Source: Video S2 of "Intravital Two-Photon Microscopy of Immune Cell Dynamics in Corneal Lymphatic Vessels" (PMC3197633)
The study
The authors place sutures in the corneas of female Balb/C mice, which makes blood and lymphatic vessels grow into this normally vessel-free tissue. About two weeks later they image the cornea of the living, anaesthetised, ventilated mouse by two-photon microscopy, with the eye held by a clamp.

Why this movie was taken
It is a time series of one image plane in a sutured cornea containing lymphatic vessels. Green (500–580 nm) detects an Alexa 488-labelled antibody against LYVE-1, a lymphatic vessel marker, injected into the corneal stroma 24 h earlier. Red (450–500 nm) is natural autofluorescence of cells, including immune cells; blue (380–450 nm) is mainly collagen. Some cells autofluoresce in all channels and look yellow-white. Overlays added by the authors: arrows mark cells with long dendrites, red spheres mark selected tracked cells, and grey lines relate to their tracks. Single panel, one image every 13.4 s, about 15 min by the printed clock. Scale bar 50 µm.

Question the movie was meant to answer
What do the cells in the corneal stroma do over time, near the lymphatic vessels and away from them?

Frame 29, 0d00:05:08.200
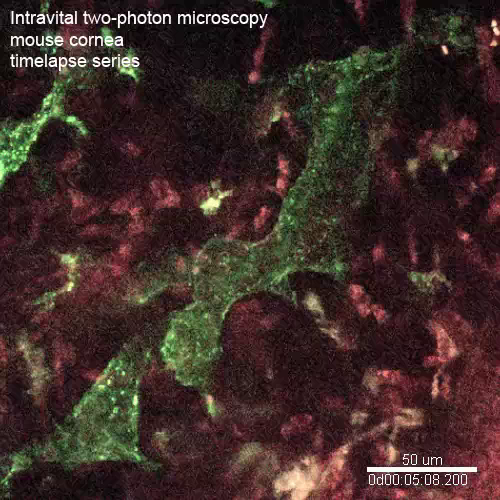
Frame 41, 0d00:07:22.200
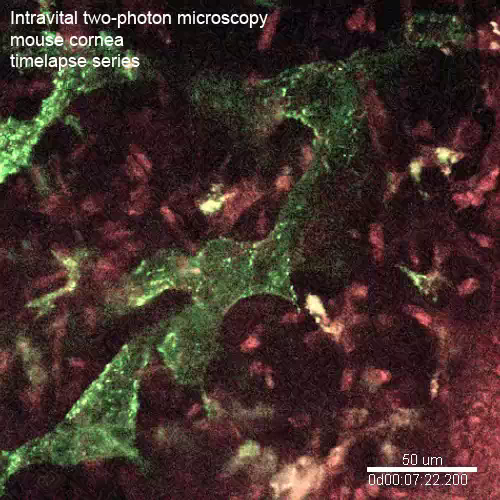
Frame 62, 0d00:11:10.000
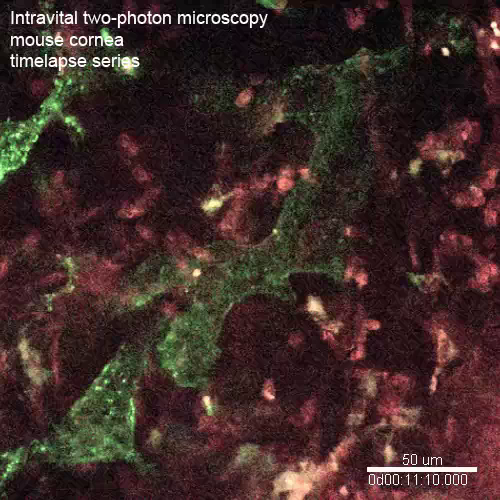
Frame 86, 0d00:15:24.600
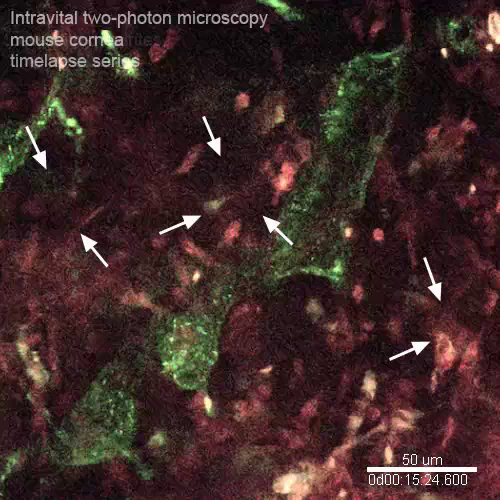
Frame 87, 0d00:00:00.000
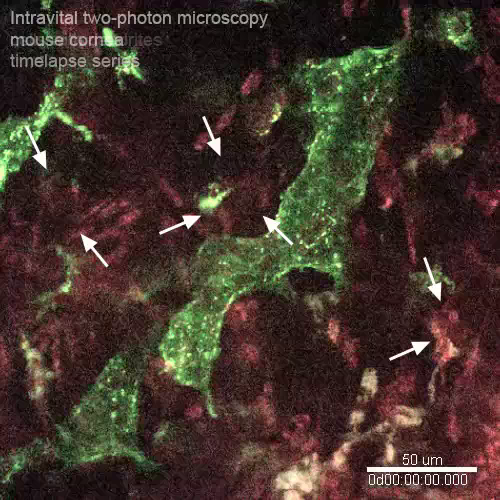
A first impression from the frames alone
One wall site holds a rounded cell for minutes, then other cells pile up around it. Seen: an elongated small cell lies at this site at about 5:08-5:21. From about 7:08 to 12:30 a rounded cell occupies almost exactly the same spot while its neighbours move. By 10:43-14:17 more small cells have joined it, making a compact group. The LYVE-1 pattern allows depth-matched pairs: 4:14-4:41 resembles 14:57-15:24, with outlined trunk walls and a bright lower corner, and the clump at the wall is thicker in the later pair. This makes a pure focus effect less likely. Inference: the first arrested cell, or the wall beneath it, may seed the accumulation through adhesion, held chemokine, a signal relayed between leukocytes, or a junctional entry site. The authors' tracks do not cover these cells.

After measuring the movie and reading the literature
Two immune cells join one halted cell
Beside a lymphatic vessel in the cornea of one living mouse, a small immune cell stopped for about ten minutes and two of the three other cells that came close to it were held beside it; what held them was not tested.

What could not be tested comes first. Nothing here separates the causes, because the cells are unlabelled, no signal was blocked, only one plane was imaged, and the event happened once. The other time-lapse cannot serve as a repeat because its colours drift. A test for a bright LYVE-1 gate at this spot came out negative.

What is seen is still clear. In a sutured cornea, small autofluorescent leukocytes move through the stroma around a lymphatic. At the inner bend, one thin cell arrives at about 4:00-4:40, rounds up, and holds its place within about a micrometre from 5:08 to about 15:00. Of three further cells that came within about 25 pixels, two stayed. One walked down the wall and stopped by about 8:40; one came from below-left and was touching by 11:37. Both were still there at 14:18. The third, earlier, came close at 7:09 and was lost from view without joining. None is seen to enter the vessel.

The obvious artefacts do not explain this. Drift is tiny and field red is flat. The focus does wander, but the two joiners are followed moving in, and depth-matched frames still show a rise in red around the core from 0.044 to 0.142, which arrow-free frames confirm. The match is only moderate, and in the late matched plane the neighbours are faint, so focus probably enlarges the apparent group. Of 65 wall segments the site gained most, but it was chosen by eye.

Several measurements go against a special wall site or a seeding cell. Stroma far from lymphatics also filled, by 1.5-1.7 times. Field-wide, the site is only in the top 3-12 percent. Another held cell lost its neighbours, one gained none, and two in a crowded area gained them. Much of the gain lies in the pocket beside a pale branched cell, whose dendrites the authors arrow, and they say such cells were constantly contacted by mobile cells.

The paper does not report this group in its text or in Figures 3-7. The nearest known case is arrest and clustering inside skin lymphatics; minutes-long arrest before crossing is also known, as is arrest within swarms. What remains is one small extravascular example. Volume imaging with labelled cell types would show whether later arrivals turn toward the cell, the wall or the dendrite.

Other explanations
Probabilities overlap, since several may act together.
1. Pale branched cell or its processes as organiser (about 0.3). For: paper says such cells were constantly contacted by mobile cells; strongest general gain lies in the pocket at (249-261,199-211); an author dendrite arrow points to about (264,215). Against: contact of a process with the core is not resolved.
2. First cell seeds the group by relay, swarm-like (about 0.1). For: order of events. Against: only 2 joiners; holding still is not enough. Among other held red objects (133,212) lost neighbours (0.137 to 0.069) and (350,232) gained none, while (478,193) and (453,239) gained in a crowded area.
3. Lymphatic entry or junction site (about 0.1). For: core about 12 px (5.5 µm) from the segmented wall, close to contact; arrest lasts minutes. Against: 0 entries seen; wall LYVE-1 at the site is ordinary, 52nd percentile early and 29th at 5-9.5 min.
4. General crowding plus chance (about 0.35). For: far stroma rises about 1.5-1.7 times, 1 of 3 visitors did not join. Against: site annulus rises about threefold.
5. Focus bringing a standing cluster into view (about 0.1 as the whole cause; likely a contributor). Against: cells 2 and 3 are followed moving in and matched planes still rise.
6. Laser injury (about 0.05). Core colour matches other red cells, but it is not excluded.

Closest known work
Nearest: PMC6440485 (passages opened): intravital ear skin, T cells and DCs arrest and cluster INSIDE lymphatic capillaries. Same: arrest and grouping at lymphatics. Differs: here outside the vessel, in cornea, cell types unknown. What is left as new is only one extravascular example in a sutured cornea.
PMC11294460 (passages opened): DCs arrest 3-15 min at the transmigration site on cultured lymphatic endothelium, preferring multicellular junctions; similar duration, but here no crossing.
PMC5347029 (passages opened): neutrophils cross lymphatic endothelium in about 4.5 min and crawl inside; no outside group in passages read.
PMC8648768 (commentary passages opened): neutrophil swarming and arrest of clustered cells; similar order, but much larger, and cell type and signals are unproven here.
PMC7227427 (searched; reference-list hits only): not a match.
PMC3197633 (source, opened): general contacts only.

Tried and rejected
Green bleaching or display scaling: raw red field median flat. Repeated frames removed. Drift at most about 1.5 px. Pure focus: matched planes still rise. Arrows in late frames: arrow-free frames agree. Bright LYVE-1 gate at the site: not found. Automated stationarity survey: returns many held objects, including vessel and branched-cell spots, and its speeds are biased low by fixed speckle, so used only for held positions. S3 as a repeat: colour drift. My earlier wording that no arrival left was too wide: an earlier visitor at 7:09 did not join.

